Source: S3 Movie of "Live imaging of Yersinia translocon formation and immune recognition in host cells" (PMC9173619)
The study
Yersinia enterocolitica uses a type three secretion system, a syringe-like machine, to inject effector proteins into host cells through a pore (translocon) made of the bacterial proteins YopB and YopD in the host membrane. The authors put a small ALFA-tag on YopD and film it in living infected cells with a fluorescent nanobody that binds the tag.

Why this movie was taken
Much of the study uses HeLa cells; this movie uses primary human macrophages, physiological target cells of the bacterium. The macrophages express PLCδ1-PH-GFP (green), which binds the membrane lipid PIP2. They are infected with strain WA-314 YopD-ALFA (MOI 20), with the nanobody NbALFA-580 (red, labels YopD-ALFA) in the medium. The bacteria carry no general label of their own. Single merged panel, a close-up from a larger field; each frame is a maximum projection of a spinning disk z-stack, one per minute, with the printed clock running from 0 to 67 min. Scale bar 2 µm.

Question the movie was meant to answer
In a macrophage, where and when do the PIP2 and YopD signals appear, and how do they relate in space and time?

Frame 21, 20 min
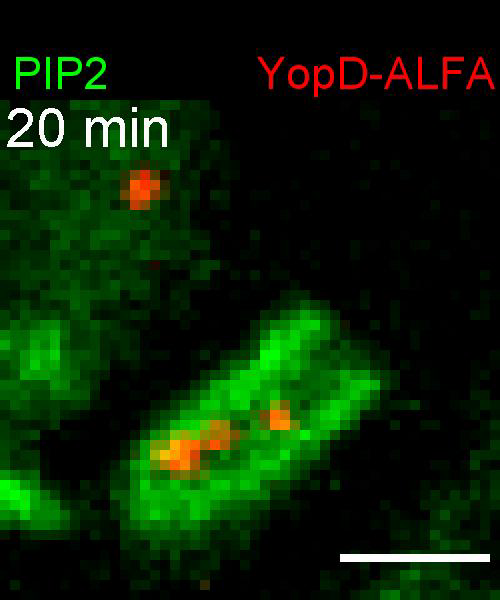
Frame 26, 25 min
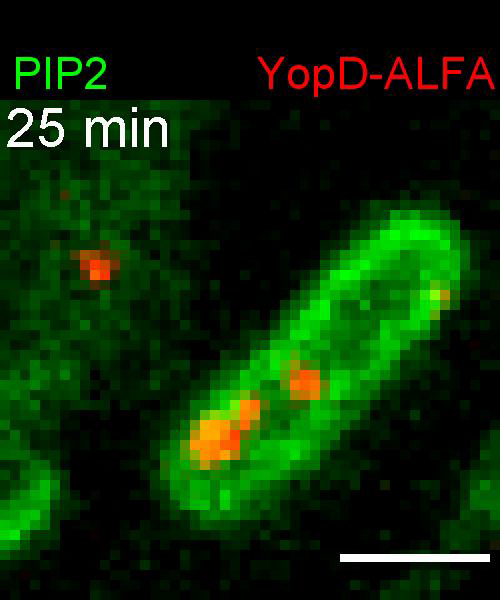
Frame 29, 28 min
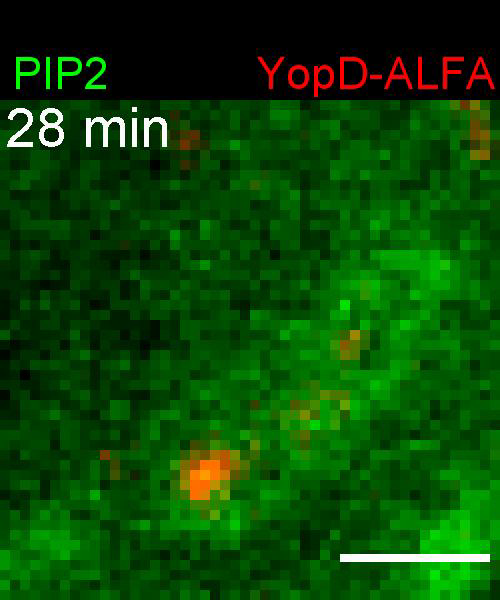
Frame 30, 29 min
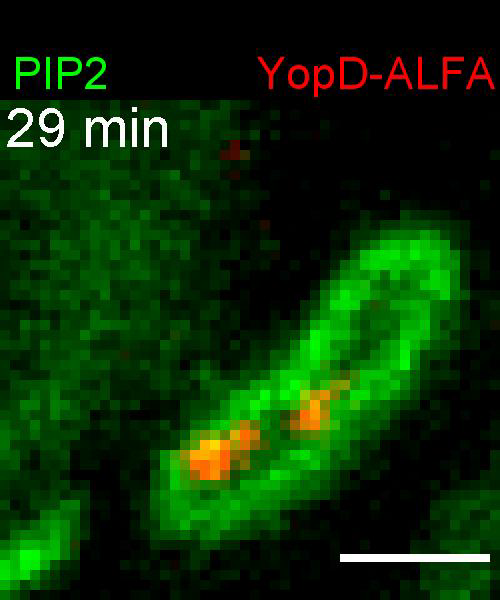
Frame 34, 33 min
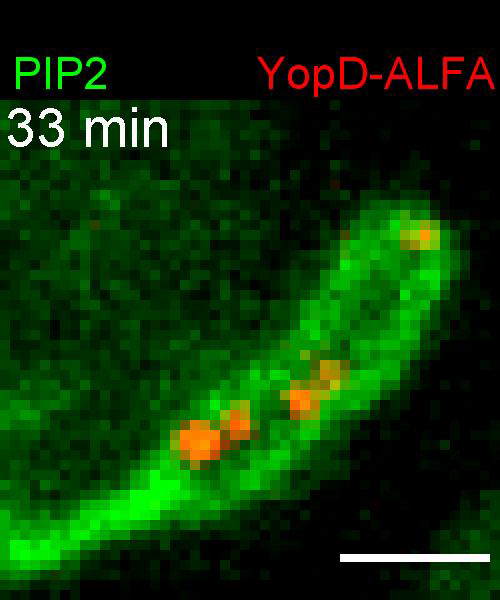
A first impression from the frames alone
YopD clusters keep their spacing until about 33 min, then spread apart along the whole row, as if carried by an elongating bacterium after a pause. Seen: the deep-to-first-mid-length distance is nearly constant at about 1.45-1.5 µm from 20 to 33 min. It then rises steadily, to about 1.6 µm at 37-39 min, 1.85 at 45, 2.0 at 54 and 2.3 at 67. Each interval in the row lengthens by roughly 1.3-1.6 fold from 33 to 67 min (deep to its neighbour, neighbour to mid-length, the mid-length pair, mid-length to cap), and the order never changes. Known: needles are anchored in the bacterial envelope, and rods elongate by inserting wall along their sides. Inference: translocons stay fixed to needles and act as natural marks of growth, so YopD follows the bacterium rather than the fluid host membrane. The flat period is the less expected part. Steady growth at the later rate should have added roughly a fifth by 33 min, so the bacterium may pause during engulfment and early secretion, then resume. The notes reported the spreading but not the preceding pause. The main alternative is a tilted compartment settling into the image plane, which would also stretch all intervals together. Host traction on the deep end is another.

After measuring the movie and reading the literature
Injection-pore spots spread apart, perhaps as bacterium lengthens
In one filmed compartment in one human macrophage, five spots marking Yersinia injection pores keep their order and move apart at about 1% per minute, as they would on the wall of a growing bacterium (growth itself was not seen), while the reported earlier pause is at most a slowing that the data do not settle.

What cannot be tested comes first: there are no z-stacks, bacterial label, needle label or growth-blocked bacteria, so growth and anchoring are inferred. Everything below concerns one compartment in one macrophage.

A Yersinia rod, or two-cell chain, is swallowed and carries five lasting YopD clusters, which I fitted in every usable frame from 20 to 67 min. The spreading is seen. Deep-to-mid distance goes from 1.40 to 2.36 µm, the row from 4.23 µm at 33 min to 6.02 µm. Four of four neighbouring intervals lengthen and order is kept. The stretch is unequal, 1.54-fold in the deep half and 1.31-fold in the front half.

The pause is unsettled. For it: the deep-to-mid distance rises 0.48% per min before 33 min and 1.2% after, a flat start fits it better by 9 BIC units, the deep-to-neighbour distance is flat to 33 min, and the front interval is flat over 31-36 min. Against it: the break times disagree (25.5 to 45 min), the deep spot is saturated and blended with its neighbour, the neighbour-to-mid interval favours one exponential, and the PIP2 outline lengthens by 0.7-1.1% per min over 25-32 min. A later-phase exponential back-predicts early means within 3%, yet gives 1.32 rather than 1.40 µm at 20 min. Some early slowing is therefore present in one interval; a halt of the whole row until 33 min is not shown.

The likeliest cause is elongation carrying needle-bound translocons (about 70%). Translocon dots sit near needle bases, and wall-anchored motors separate this way in growing E. coli, the nearest known result. A levelling row would need initial tilts of at least 40-50 degrees and should decelerate, which is not seen. Pulling by the PIP2 tail fits the 31.5 min slope change and the stronger deep stretch, but not the front half. Two joined cells could explain the unequal stretch.

Other movies do not repeat it cleanly (0 of 4). In the two that could be measured, some pairs spread (S4 4 of 5, S1 2 of 3, sharing spots) while S4 H-B and S1 T-P stay constant; S4 also reorients. The fixed control looks unchanged for 105 min, by eye.

Fig 3F prints stills to 45 min, used only for the order of PIP2 and YopD. Slowed division during secretion and quick recovery are known in culture, and bacteria came from ice-cold PBS, so even a real pause would have ordinary explanations. What remains new is small: translocon spots separating like growth landmarks in one living macrophage.

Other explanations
1. Tilted rigid row settling into the plane (about 17%). For: maximum projection; the D-M1 angle swings 20 to 33 to about 15 degrees; S4 spacing changes coincide with reorientation. Against: needs at least 50 degrees (deep half) and 40 degrees (front half) of initial tilt, and levelling should decelerate, which is not seen. A bent row tilting unequally is not excluded.
2. Host traction on the deep end (about 8%). For: the PIP2 tail reaches the deep end at about 31-32 min, near the 31.5 min change of slope in D-M1, and the deep half stretches more. Against: the front half also lengthens, and spreading continues after the tail shortens.
3. Two joined cells separating: compatible with growth; as sole cause it fails because intervals within both halves lengthen and M1-M2 adds only about 0.15 µm.
4. Blending, turnover or fading shifting centroids: likely contributes to early flatness; unlikely for the spreading, since N-M1 and M2-C do not use D.
5. Drift or rescaling: drift cannot change relative distances; estimated outline width shows no trend (1.34-1.79 µm), although after 33 min that outline includes tail and cell body.

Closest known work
Nearest: PMC8042023 (opened): in E. coli, distances between wall-anchored flagellar motors grow during elongation and poles are inert. Same principle; differs in species, complex and absence of a host cell.
PMC6324820 (opened): translocon dots about 110 nm from YscD and dependent on LcrV in infected cells. Same structures; passages read show no spacing over time.
PMC6753693 (opened): Y. enterocolitica slows division while secreting and resumes within minutes afterwards, in vitro. Bears on the pause; uses medium switches, not spots in a host cell.
PMC12244630 and PMC10203498 (abstracts only): secretion-linked growth inhibition.
PMC9173619: source, opened.
Left as new: only that translocon spots in one living macrophage separate with time in the way such landmarks would.

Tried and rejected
PIP2 segmentation after 33 min merged with tail and cell body; only 25-32 min was used. One-exponential, linear, hinge and flat-then-exponential models compared; N-M1 and M1-C hinge breaks fell at 61.5 and 45 min, so no common break emerges. Tilt-only model tested for angle and curvature. S4 E-B is flat to 18.5 min then rises (BIC gain 36), resembling the claimed pause, but it coincides with reorientation, H-B does not change, and A-H prefers one exponential, so it was not counted. S1 and S4 links were made by hand in crowded fields. S3 Fig was judged by eye only.

